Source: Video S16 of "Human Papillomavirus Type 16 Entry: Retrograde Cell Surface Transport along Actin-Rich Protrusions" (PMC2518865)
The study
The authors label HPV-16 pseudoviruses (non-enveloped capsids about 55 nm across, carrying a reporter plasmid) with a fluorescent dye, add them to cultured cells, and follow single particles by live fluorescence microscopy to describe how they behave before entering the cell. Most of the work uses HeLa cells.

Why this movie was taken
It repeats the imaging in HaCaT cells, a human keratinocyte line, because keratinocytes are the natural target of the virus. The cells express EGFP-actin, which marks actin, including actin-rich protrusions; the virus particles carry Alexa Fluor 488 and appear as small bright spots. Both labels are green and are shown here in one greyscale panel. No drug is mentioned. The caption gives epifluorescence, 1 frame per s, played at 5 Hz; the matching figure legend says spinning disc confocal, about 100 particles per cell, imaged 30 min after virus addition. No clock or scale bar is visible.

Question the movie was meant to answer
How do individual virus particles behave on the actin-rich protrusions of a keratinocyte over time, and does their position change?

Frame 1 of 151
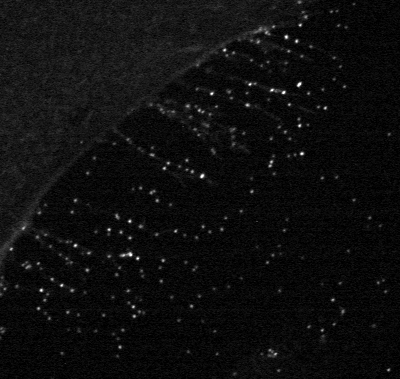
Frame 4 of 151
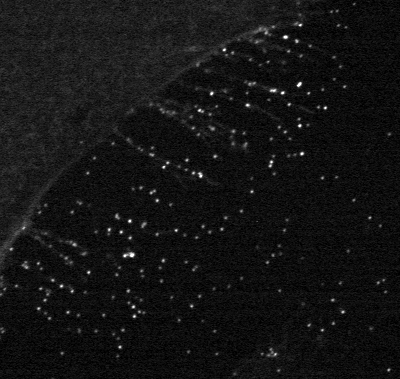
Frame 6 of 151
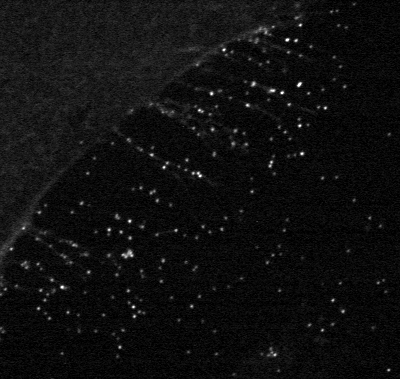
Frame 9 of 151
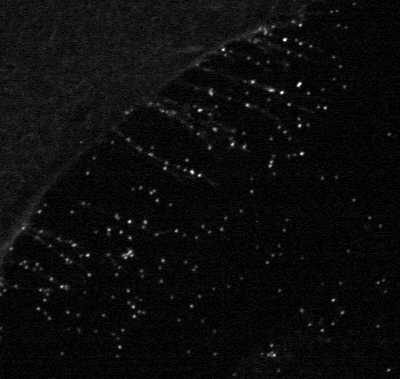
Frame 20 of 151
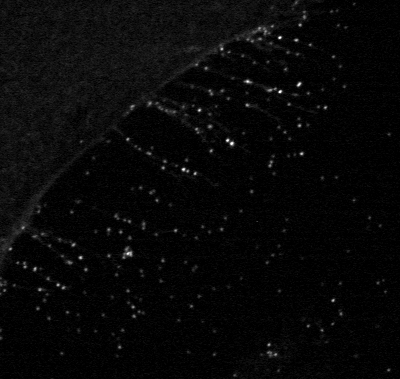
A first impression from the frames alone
The capsid the notes call fixed creeps cellward at roughly one third of the speed of its neighbours. The notes and summary say this particle never moves. By eye across the close-ups, it ends about two to three spot widths closer to the cell, while the anchored row of particles beside the upper protrusions stays within a fraction of a spot width. Coupled capsids on the same protrusion move about four spot widths or more over most of the movie. The particle progresses irregularly, with holds and one apparent setback around frames 69-78. Its intermediate speed does not fit an anchor to the substrate. It suggests slipping, clutch-like coupling to the flowing actin, or a seat on a second, slower fibre; early frames show a faint strand beside the shaft. If real, this corrects point 1 of the summary: coupling would be graded, not on or off.

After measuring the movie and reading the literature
"Slow" virus particle wanders on a second strand
One virus particle that looked fixed beside a long cell protrusion does move, but it wanders back and forth along its own faint actin strand, and its overall shift toward the cell is no larger than such wandering could produce by chance.

The first reader noticed that a capsid described as immobile, beside the long protrusion of a HaCaT cell, ends closer to the cell. The pixels bear this out for that one particle. After removing a drift defined by 98 anchored spots (residual at most 0.7 px), it moves 10.1 px cellward, nearly four spot widths. One carried capsid on the adjacent shaft moves 24.7 px, and three anchored ones under 0.4 px. It is one continuous spot. So it is not fixed to the glass, and the ratio is 0.41.

What could not be shown comes first. Actin flow on its strand was not measurable, so the degree of coupling is untested. Nor is the cellward shift clearly a drift: against a random walk with the particle's own step size, it gives two-sided p = 0.12, and by sign-flip 0.06; one-sided values are 0.06 and 0.03. A weak true drift remains possible.

The average hides holds, forward runs and outward runs: outward over frames 61-80 and, by about 4 px, over 113-119. The carried neighbour never slips back by more than 0.3 px. For 120 frames the spread of displacements grows as in a random walk, with a net gain of 3.4 px. The last 31 frames gain 5.8 px at near the neighbour's speed, which looks like a switch to carriage, but a run that large somewhere in such a walk is common (p = 0.35). Steps do not follow the neighbour's.

Time-averaging shows why it differs. A second, faint EGFP-actin strand leaves the cell separately, runs beside the bright shaft, passes through this capsid and forks beyond it. The capsid stays within a pixel of it and moves mainly along it, with about 3 px of sideways shift that the strand's tip side also shows. The reader's second fibre is therefore supported. That it is slower is not: its fork moved cellward faster than the capsid over 50 frames, though zipping could explain that. Sliding of the strand itself is not excluded.

The best reading is one capsid moving back and forth on its own thin protrusion. A steadily slipping clutch fits poorly; an intermittent one is not excluded. Of three comparison movies, none shows a steady partial-speed creeper, though only chosen protrusions were examined.

The paper (PMC2518865) already reports both directed transport and diffusion on HaCaT protrusions. This example corrects an 'immobile' label; it does not show that coupling is graded.

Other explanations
1. Slipping or graded clutch (about 12%). For: intermediate mean, cellward direction, borderline one-sided drift. Against: two outward runs of 2-4 px, far above tracking noise; no correlation with C1's steps; the mean is a mix of near-zero, backward and faster-than-C1 segments. A clutch that releases and diffuses between grips is not excluded.
2. Full coupling to slower actin in the side strand (about 8%). For: the strand is real. Against: reversals; the fork shifts cellward about 5.6 px by frames 41-50 (match 0.81) while P1 moves about 2 px, though the fork may zip rather than flow.
3. The strand itself moves, carrying a fixed P1 (about 10%). For: tip-side strand position shifts by up to 2.3 px sideways, and P1 shifts 2.9 px sideways. Against: sway cannot readily give 10 px along the strand. The cell-side strand test failed because it picked up the bright shaft, so lengthwise sliding is not excluded.
4. Stage drift, noise or replacement by another spot (<2%): excluded by 98 anchored spots and one continuous spot.
5. Substrate anchor: excluded for P1. Another spot, on the shaft at (128,139), is near-fixed (1.65 px) while carried spots reach it and spots continue beyond, by passing or exchange.

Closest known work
PMC2518865 (source, opened): same movie; reports both diffusion and directed transport on HaCaT protrusions. Left as new: only the identification of this one capsid as mobile and on a separate strand.
PMC2777510 (review, passages opened): diffusion, drift and confinement are general virus motions, and L1-CAM may be flow-engaged, diffusive or stationary. Does not treat this particle.
PMC12849310 (listing only): surface particles not following actomyosin flow in detached Dictyostelium.
Seven searches found no report of partial-speed HPV capsids; they cover titles and abstracts only.

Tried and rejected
Late switch to directed motion: rejected as unproven, p = 0.35 after allowing for choice of window and direction.
Automatic field-wide linking: identities swapped where spots meet, and P1's track stopped at 122; P1 was re-followed on the aligned stack and checked by eye.
Fork matching after frame 60: correlation 0.6-0.7 with jumps, not used.
Cell-side strand position: hit the search limit on the bright shaft, failed.
Population speed histogram (124 of 177 long tracks under 1 px, broad spread above): confounded by protrusion-specific flow and swaps, so not a test of graded coupling.
Brightness of P1: rejected because of display scaling.
Spot-following in S6 failed for several seeds; kymographs used.

